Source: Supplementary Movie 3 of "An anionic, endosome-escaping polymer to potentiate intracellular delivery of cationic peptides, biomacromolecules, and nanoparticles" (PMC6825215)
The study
The authors treat cultured cells with the anionic polymer PPAA and with peptides carrying cationic cell-penetrating sequences, either mixed together or one after the other, and follow where polymer and peptide go.

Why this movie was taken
It is the peptide-only condition, to set beside movies of peptide given with or after the polymer. Live primary human coronary artery vascular smooth muscle cells receive 10 µM YARA-MK2i peptide labelled with Alexa-488 (green). The legend also lists a dose of rhodamine-labelled PPAA, but describes the treatment as peptide alone. The blue channel is not explained in the legend. Single-panel time-lapse confocal microscopy. The legend says one image every 10 s for an hour, starting just before treatment; the methods, for what appears to be the same experiment, say two images per minute from 2 min before treatment, with a ×20 objective. The real interval is therefore uncertain. No clock or scale bar is evident in the first and last frames.

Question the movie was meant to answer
Where is the labelled peptide relative to the cells over time when it is given without polymer?

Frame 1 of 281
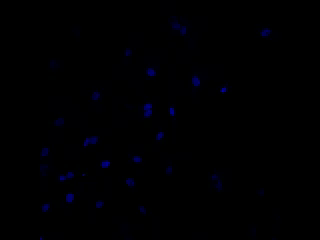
These are living smooth muscle cells from the wall of a human coronary artery, grown as a sparse layer. Their plasma membrane normally keeps out a peptide as large and charged as YARA-MK2i. The YARA part is rich in positively charged arginines, and in other cell types such sequences bind anionic heparan sulfate chains on the cell surface and enter mainly by endocytosis, often staying trapped in vesicles. The cargo is designed to inhibit MK2, a stress-activated kinase in the cytosol that drives inflammatory signalling, so uptake into vesicles alone would not bring it to its target. PPAA, the polymer used in the companion movies, is known to disrupt membranes as endosomes acidify. Here the cells should face the peptide without that help, so the test is whether it stays in the medium, coats the membrane or gets inside.

The cells appear to be in their baseline state: no Alexa-488 signal stands out in the medium, on cell surfaces or inside cells, as expected before dosing. What shows is a scatter of compact ovals, probably nuclei carrying a DNA dye, though the legend does not identify this channel. Some lie in touching pairs, which could be neighbouring or binucleate cells. Cell bodies are unlabelled, so their borders must be inferred.

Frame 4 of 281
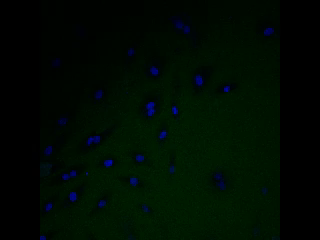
The labelled peptide has reached the cells and, at this first contact, the smooth muscle cells are keeping it out. Alexa-488 signal rises across the medium within a single frame step, too abruptly for cellular uptake and as expected when peptide is pipetted in. Its unevenness across the field could reflect incomplete mixing or a tilted focal plane.

The cell bodies now show as dark, often spindle-shaped gaps around and beyond the nuclei, where intact cytoplasm displaces the peptide solution. This supports reading the ovals as nuclei. Thin cell edges probably escape detection because fluorescent medium above them falls within the same optical section. No bright rim or internal spots stand out, so any peptide bound to surface heparan sulfate is still too little to see. One faint nucleus at the field's edge now lies in a paler patch with some peptide-channel signal, possibly a leaky, damaged cell. All nuclei shift together, so the dish moved rather than the cells.

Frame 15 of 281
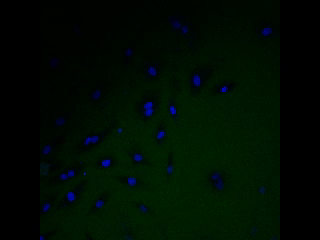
The smooth muscle cells are still excluding the peptide: their bodies remain dark against Alexa-488 medium that has brightened by about an eighth, with no filling relative to it. The dark zones stay sharp around the nuclei and along some tapering processes, so the membranes appear intact and the cationic peptide is not entering the cytosol in detectable amounts. Sparse surface binding or early endocytosis could still be below detection, since this interval is probably about two minutes and bright medium would mask weak signal.

Peptide does gather on one small body beside a touching pair of nuclei. It carried nuclear-channel signal but no peptide signal before dosing, and within a few images its peptide signal reaches about twice that of the medium around it. It is probably a dead-cell fragment whose exposed DNA or other anionic material binds the arginine-rich peptide. A second body with both signals arrives near the tip of one binucleate-looking cell's process, shifts, then stays put, probably debris settling. The pale patch at the field's edge does not clearly brighten. The medium's unevenness persists, and nuclei are also dimmer on that side, which favours a tilted focal plane or uneven illumination over incomplete mixing.

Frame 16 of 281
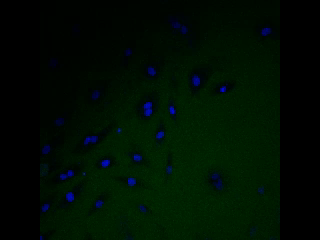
The smooth muscle cells did not visibly change over this single frame step, and they still exclude the peptide. The Alexa-488 medium brightens abruptly by about a tenth, and the dim signal over the cell bodies rises in the same proportion, so no extra peptide has entered them. A change this sudden and shared is not uptake; mixing, focus or detector gain could cause it. No bright rim, puncta or gradual filling appears. Some processes look a little crisper, which the brighter surround would explain without spreading. The nuclei all shift together by a small amount, which is sample or stage drift rather than migration.

The small body near the process tip makes the same shift, as does the one beside the neighbouring pair of nuclei, so both now seem to be resting on the substrate or a cell rather than floating. The one beside the pair keeps its strong peptide signal, still consistent with a fragment that binds peptide. Their origin is not shown, and neither says anything about uptake by intact cells.

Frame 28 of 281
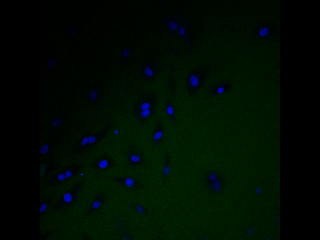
The smooth muscle cells still keep the peptide out, and continued contact has not visibly changed that. Their bodies and longer processes remain dark against the Alexa-488 medium, with no gradual filling, bright rim or internal puncta. A leaky membrane would let peptide spread into the cytosol and, given its positive charge, probably gather on nucleic acids, yet no nucleus within a dark cell body gains obvious peptide signal. Slow endocytosis remains possible, because a few small vesicles could go unseen at this magnification.

The medium's brief brightening reverses, falling by about a seventh, and the signal over cell bodies falls with it. Lost medium signal has therefore not moved into cells; mixing, focus or gain fits a change that rises and falls better than uptake or steady bleaching. Nuclei brighten meanwhile, perhaps through settling focus or continued dye loading. They keep their spacing while moving together, so the sample drifted and the cells did not visibly migrate or contract. The two small bodies largely follow, and the one beside the nuclear pair stays clearly peptide-positive. The pale patch is leaving the field and shows no progressive brightening, so it cannot settle whether that cell is leaky.

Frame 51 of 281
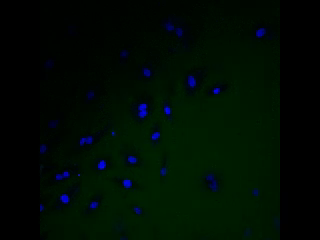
The smooth muscle cells still exclude the peptide about 8 minutes after dosing, taking about 10 s per frame; the companion sequential movie's nominal 30-minute polymer step supports that scale. Their bodies stay darker than Alexa-488 medium that holds nearly level, and no cell gains a bright rim, puncta or nuclear peptide. Some processes are harder to trace, but the medium has not dimmed, and this frame is heavily smoothed by compression, so the lost contrast cannot be read as peptide filling the cytoplasm. Any slow endocytosis remains below detection.

The nuclei mostly drift together, but the nucleus of one small spindle-shaped cell begins to move toward a larger neighbour, by a small fraction of its own length, probably through slow crawling or cytoskeletal pulling. No cell contracts, rounds or dies. The settled bodies near the two cell pairs keep their places and nuclear-channel signal; their peptide signal is blurred here, which does not show that peptide has left them.

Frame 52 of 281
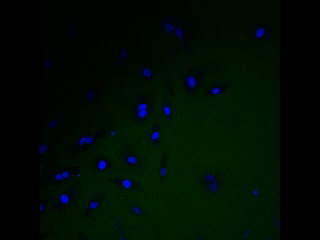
The smooth muscle cells did not visibly change over this single frame step, and they still exclude the peptide. Their bodies stay dark against the Alexa-488 medium, with no bright rim, puncta or nuclear peptide signal. Several tapering processes are easier to trace again, including one beside a brightly stained nucleus and a thin dark sliver with no obvious nucleus, probably part of a cell in thin section. Cells could not extend processes or expel peptide everywhere at once in one step, so the cytoplasm had most likely stayed peptide-free throughout, and compression accounts for the fading.

The small body beside one pair of nuclei again shows peptide signal at about twice the local medium, so it still holds peptide and remains the clearest local peptide accumulation, outside any filled cell. The fine speckle spread through the medium covers cell-free areas too, so it is probably detector noise, not endocytic vesicles. The nuclei keep their shapes and arrangement, with only a small shared drift.

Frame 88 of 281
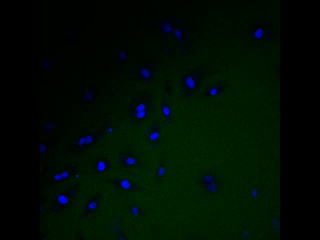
The smooth muscle cells still keep the peptide out while some move on their own. The Alexa-488 medium brightens slightly, by just under a tenth, and the dim signal over cell bodies rises no faster, with no bright rim, green puncta or peptide-positive nuclei inside them. Faint specks around several nuclei strengthen in the nuclear channel, proportionally more than the nuclei do where they are clearest, but they carry no peptide signal; dye or autofluorescence in organelles could explain them.

One faint nucleus near the field's edge shifts steadily by less than its own length, probably through slow crawling or repositioning inside its cell, and the spindle-shaped cell's nucleus continues toward its larger neighbour while its outer tip stays put. The thin sliver without a visible nucleus condenses into a compact dark patch, as if that process thickens or rises into the optical section. The body near the binucleate-looking cell moves onto the tip of its process, mainly in the later part. The process may be carrying it, though loose debris could also slide. These small movements, with continued exclusion, suggest the cells remain viable, but slow endocytosis could still go undetected.

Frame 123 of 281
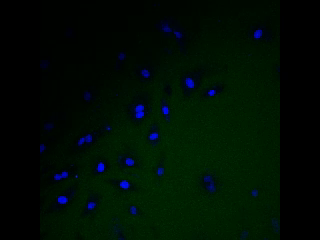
The smooth muscle cells still exclude the peptide, even though exposure now probably totals at least 20 minutes. Their bodies stay dark against Alexa-488 medium of similar brightness, with no peptide-positive rim, puncta or nuclei, so neither membrane leakage nor substantial endocytosis is detectable. Nuclear-channel specks are somewhat clearer around several nuclei, but they carry no matching peptide signal. They may be dye or autofluorescence in organelles, so they do not report delivery.

The settled body near the binucleate-looking cell moves slowly beyond the shared drift, ending slightly nearer that cell's nuclei. It looks more compact and sits in a peptide-dark patch at the end of the process. The cell may be drawing it inward by retrograde surface flow or by retracting the process, which fits carrying better than the pushing I suggested earlier, though sliding debris remains possible. One nucleus of that pair also shifts slightly against the drift, a hint of a cell still repositioning itself. No cell visibly rounds up.

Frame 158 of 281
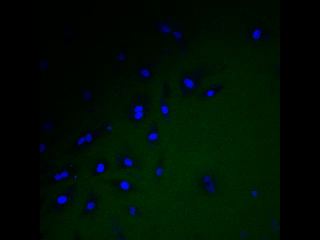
The smooth muscle cells still exclude the peptide after at least 25 minutes of probable exposure. Their bodies stay dark against Alexa-488 medium of similar brightness, with no peptide rim, puncta or nuclear accumulation. Longer contact alone has therefore not produced detectable delivery, although weak surface binding or sparse endocytosis could still be missed. The specks around nuclei remain in the nuclear channel without matching peptide signal.

Cells reposition slowly and individually. One nucleus shifts steadily by a fraction of its length while a close neighbour barely moves, so this exceeds shared drift and probably reflects crawling or cytoskeletal pulling on the nucleus.

The small body beside the binucleate-looking cell has reversed and now creeps outward, mostly in the later part of the interval, while the nuclei hold nearly still. That weakens my idea of steady inward retrograde transport; a process that extends and retracts could carry it both ways, but loosely attached debris could also wander.

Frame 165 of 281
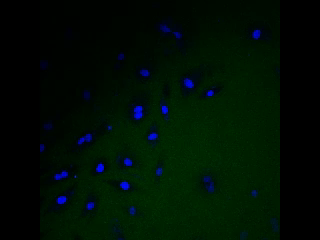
The smooth muscle cells did not visibly change over this short interval, probably one to a few minutes, and they still exclude the peptide. Their bodies and tapering processes stay dark against Alexa-488 medium of steady brightness, and no peptide-positive rim, puncta or nuclei appear. The nuclear-channel specks near several nuclei vary slightly in visibility from frame to frame, with no lasting gain or matching peptide signal, so they show no vesicle build-up.

The nuclei hold their spacing almost exactly, including the close neighbours in which one had been repositioning. The interval is too brief to tell a real pause from crawling too slow to register. The small body beside the binucleate-looking cell also stays put, so its outward creep has not visibly continued. That fits intermittent movement on a process or loosely held debris, and does not separate them. The steady contrast suggests the membranes remain intact, although sparse endocytosis could still go undetected.

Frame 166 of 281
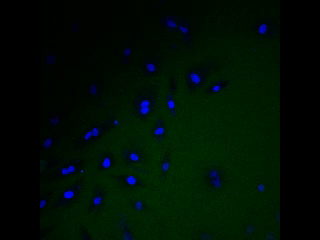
The smooth muscle cells did not visibly change over this single step, and they still exclude the peptide. All the nuclei jump together by most of a nuclear length with their spacing and shapes kept. Separate cells could not crawl in such unison, so the dish or stage moved. The companion movies jump by a similar amount at this same frame, which is when the sequential condition receives its peptide, so the plate was probably being handled for that dose. Cell bodies and processes stay dark against the Alexa-488 medium, with no peptide rim, puncta or nuclear signal, so the disturbance did not make the membranes leak detectably.

Both small bodies keep their places beside their neighbouring cells, which suggests they are at least lightly attached and makes freely loose debris less likely.

The jump also brings a pale patch with mixed nuclear- and peptide-channel signal back into view at the field's edge, in the place of the possibly leaky cell noted earlier. It is no brighter in peptide than it was soon after dosing, although the medium has brightened since, so what can be seen of it has not progressively filled. It remains an exception to the clear exclusion seen elsewhere.

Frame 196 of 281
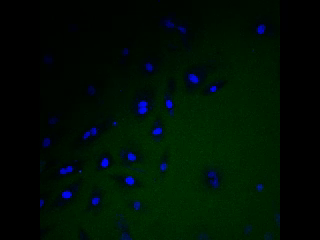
The smooth muscle cells still exclude the peptide after what is probably at least 30 minutes of exposure. The Alexa-488 medium brightens a little further, and the signal over cell bodies rises only in proportion, with no peptide-positive rim, puncta or nuclei inside them, so the cargo shows no detectable route to cytosolic MK2.

Individual cells keep repositioning. Beyond the shared drift, the nucleus of one spindle-shaped cell shifts gradually toward a larger neighbour, by a fraction of its length. Another nucleus moves slightly relative to the cell just beyond it. Slow crawling or cytoskeletal pulling on the nucleus could explain both, and suggests these cells remain active after the stage jump.

Near the tail of one tapering cell, a tiny pale speck with a dark, peptide-excluding edge appears late in the interval; it could be a bleb, a process tip or settled debris. Nuclear-channel specks are somewhat clearer around a central binucleate-looking cell, and faint streaks lie along a thin dark process between two others, which fits dye or autofluorescence in organelles along the cytoskeleton, without matching peptide signal. The body beside the other binucleate-looking cell shifts slightly sideways, which does not support continued outward transport. The pale edge patch does not brighten.

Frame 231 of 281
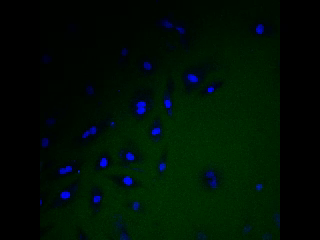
The smooth muscle cells still exclude the peptide after probably at least 35 minutes of exposure, while some keep moving on their own. The signal over cell bodies stays a constant fraction of the slowly brightening Alexa-488 medium, with no peptide-positive rim, puncta or nuclei. Active cells therefore still do not take up a detectable amount, although sparse endocytosis could be missed.

The spindle-shaped cell continues toward its larger neighbour. Its nucleus and tapering outer tip shift together, which favours crawling of the whole cell over the nucleus merely being pulled within it. The nuclei of the binucleate-looking cell advance along its process toward the small body at the tip, closing that gap by about a tenth. The once-separate dark sliver is joining the process of the tall cell below it, so it probably belongs to that cell or touches it.

The nucleus of another cell, low in the main cluster, holds nearly still, then steps against the shared drift in the later part of the interval and largely stops. Such a burst probably reflects adhesions letting go under actomyosin tension, or the nucleus being pulled forward suddenly. The cell's body does not fill with peptide. The excluding edge beside the tapering cell's tail deepens briefly, then fades.

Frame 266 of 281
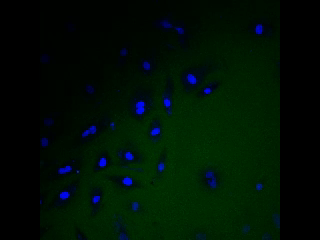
The smooth muscle cells still exclude the peptide after probably at least 40 minutes: their bodies keep the same contrast against slightly brighter Alexa-488 medium, with no peptide rim, puncta or nuclear gain.

The spindle-shaped cell keeps crawling, its nucleus and outer tip advancing together. Because it moves along its own long axis, it is better described as sliding past its larger neighbour's flank than heading straight at it, as I implied earlier. The neighbour's nucleus meanwhile turns to a steeper angle while barely changing place, probably rotated by cytoskeletal forces inside that cell. The tall cell and the former dark sliver above it now form one continuous tapering process.

The small peptide-excluding spot between the tail of one tapering cell and the end of another cell's process returns about a third of the way through the interval and persists, after its earlier brief appearance. A feature that comes and goes in one place fits a protrusion or bleb moving in and out of the optical section, though debris remains possible; tiny specks at its edge do not establish uptake. The body near the binucleate-looking cell becomes less compact, with a second lobe, which fits a fragment turning or breaking up.

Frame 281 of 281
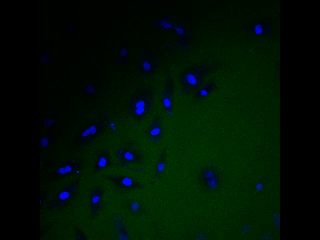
The smooth muscle cells finish the movie still excluding the peptide, after probably 45 to 50 minutes of exposure. Their bodies stay dark, at the same fraction of the Alexa-488 medium's brightness as early on, without a peptide-positive rim, puncta or nuclei, and the pale patches at the field's edge gain none. Peptide given without polymer therefore remains in the medium as far as can be resolved. In both companion movies with PPAA, bright peptide spots and streaks are plain over and between cells at this stage, so a comparable accumulation would have been seen here; sparse endocytosis or weak surface binding could still be missed.

The spindle-shaped cell barely moves at first, then slides faster past its neighbour in the second half. Its outer tip is drawn in at least as far as the nucleus advances, so the cell shortens behind the nucleus and that tip is the trailing end. Rear adhesions probably released under actomyosin tension, so its crawling is less steady than before.

The body near the binucleate-looking cell separates into clearer lobes, favouring a fragment breaking up. The peptide-excluding spot becomes less distinct, without settling its identity.

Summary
Smooth muscle cells from a human coronary artery meet a large, cationic peptide and keep it out. Their plasma membrane blocks diffusion into the cytosol; in other cell types such peptides are endocytosed, and the YARA MK2 inhibitor itself enters mesothelial cells mainly through caveolae, in assays lasting up to 24 h (PMC3882240). Frame 1 is the baseline. By frame 4 (about 0.5 min), Alexa-488 peptide has reached the medium, and cell bodies show as dark gaps around what are probably stained nuclei. Exclusion persists through frame 28 (about 5 min), frame 123 (20 to 22 min), frame 166 (27 to 30 min, when the dish jumps) and frame 281 (47 to 52 min), with no resolvable peptide rim, puncta or nuclear signal in intact cells. These times take 10 to 11 s per frame: each image fills three frames, and the sequential companion movie's nominal 30-minute polymer step ends at frame 166. The medium brightens briefly early on, then rises by about 40% from frame 28 to the end near the cells, while the signal over cell bodies stays a constant fraction of it. The cells remain active: individual nuclei reposition, and a spindle-shaped cell slides past its neighbour, faster near the end. No clear rounding or cell death is seen.

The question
Without polymer, the peptide stays mainly in the medium around the cells, which exclude it from their bodies. Frames 28, 123, 166 and 281 are representative; frame 1 is the pre-dose comparison. Both companion movies with PPAA show many bright peptide spots and streaks over and between cells, so a similar accumulation would have been visible here. Two exceptions are local. A small body beside one pair of nuclei collects peptide from the first images and holds it, probably as a dead-cell fragment. A faint edge patch with mixed signal (frames 28 and 166) may be a leaky cell, but shows no progressive filling. The movie argues clearly against bulk entry into the cytosol or nuclei, but bright medium, low magnification and compression could hide weak surface binding or sparse endocytosis. No diffuse rhodamine signal is evident, which fits peptide alone, though it cannot prove PPAA was absent.

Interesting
Nuclear-channel specks become clearer around several nuclei between frames 28 and 281, without matching peptide. Nuclei brighten too, but around one cell the perinuclear signal rises several-fold more than its nucleus does. Dye or autofluorescence in lysosomes or mitochondria is possible; the source is unknown and focus could contribute. Image undyed and untreated cells, then add lysosome and mitochondria markers.

The spindle-shaped cell moves closer to its larger neighbour, cutting the distance between their nuclei by about a third from frame 28 to frame 281, while the neighbour's nucleus rotates. Its nucleus moves first with the outer tip fixed; later the tip retracts. This suggests bursts of rear-adhesion release, perhaps with mechanical contact. The movement is clear; the mechanism is a guess. Label actin and paxillin, and inhibit ROCK or myosin II.

Several nuclei stay paired throughout, suggesting binucleate cells. In one pair, near the top of the field, the nuclei move apart by about half their initial spacing, taper toward each other by frame 123 and stay joined by a faint strand. That hints at tension, a chromatin bridge or late separation of daughter cells. The separation is clear, binucleation moderately likely and a bridge speculative. Membrane and lamin labels with z-stacks would test this.

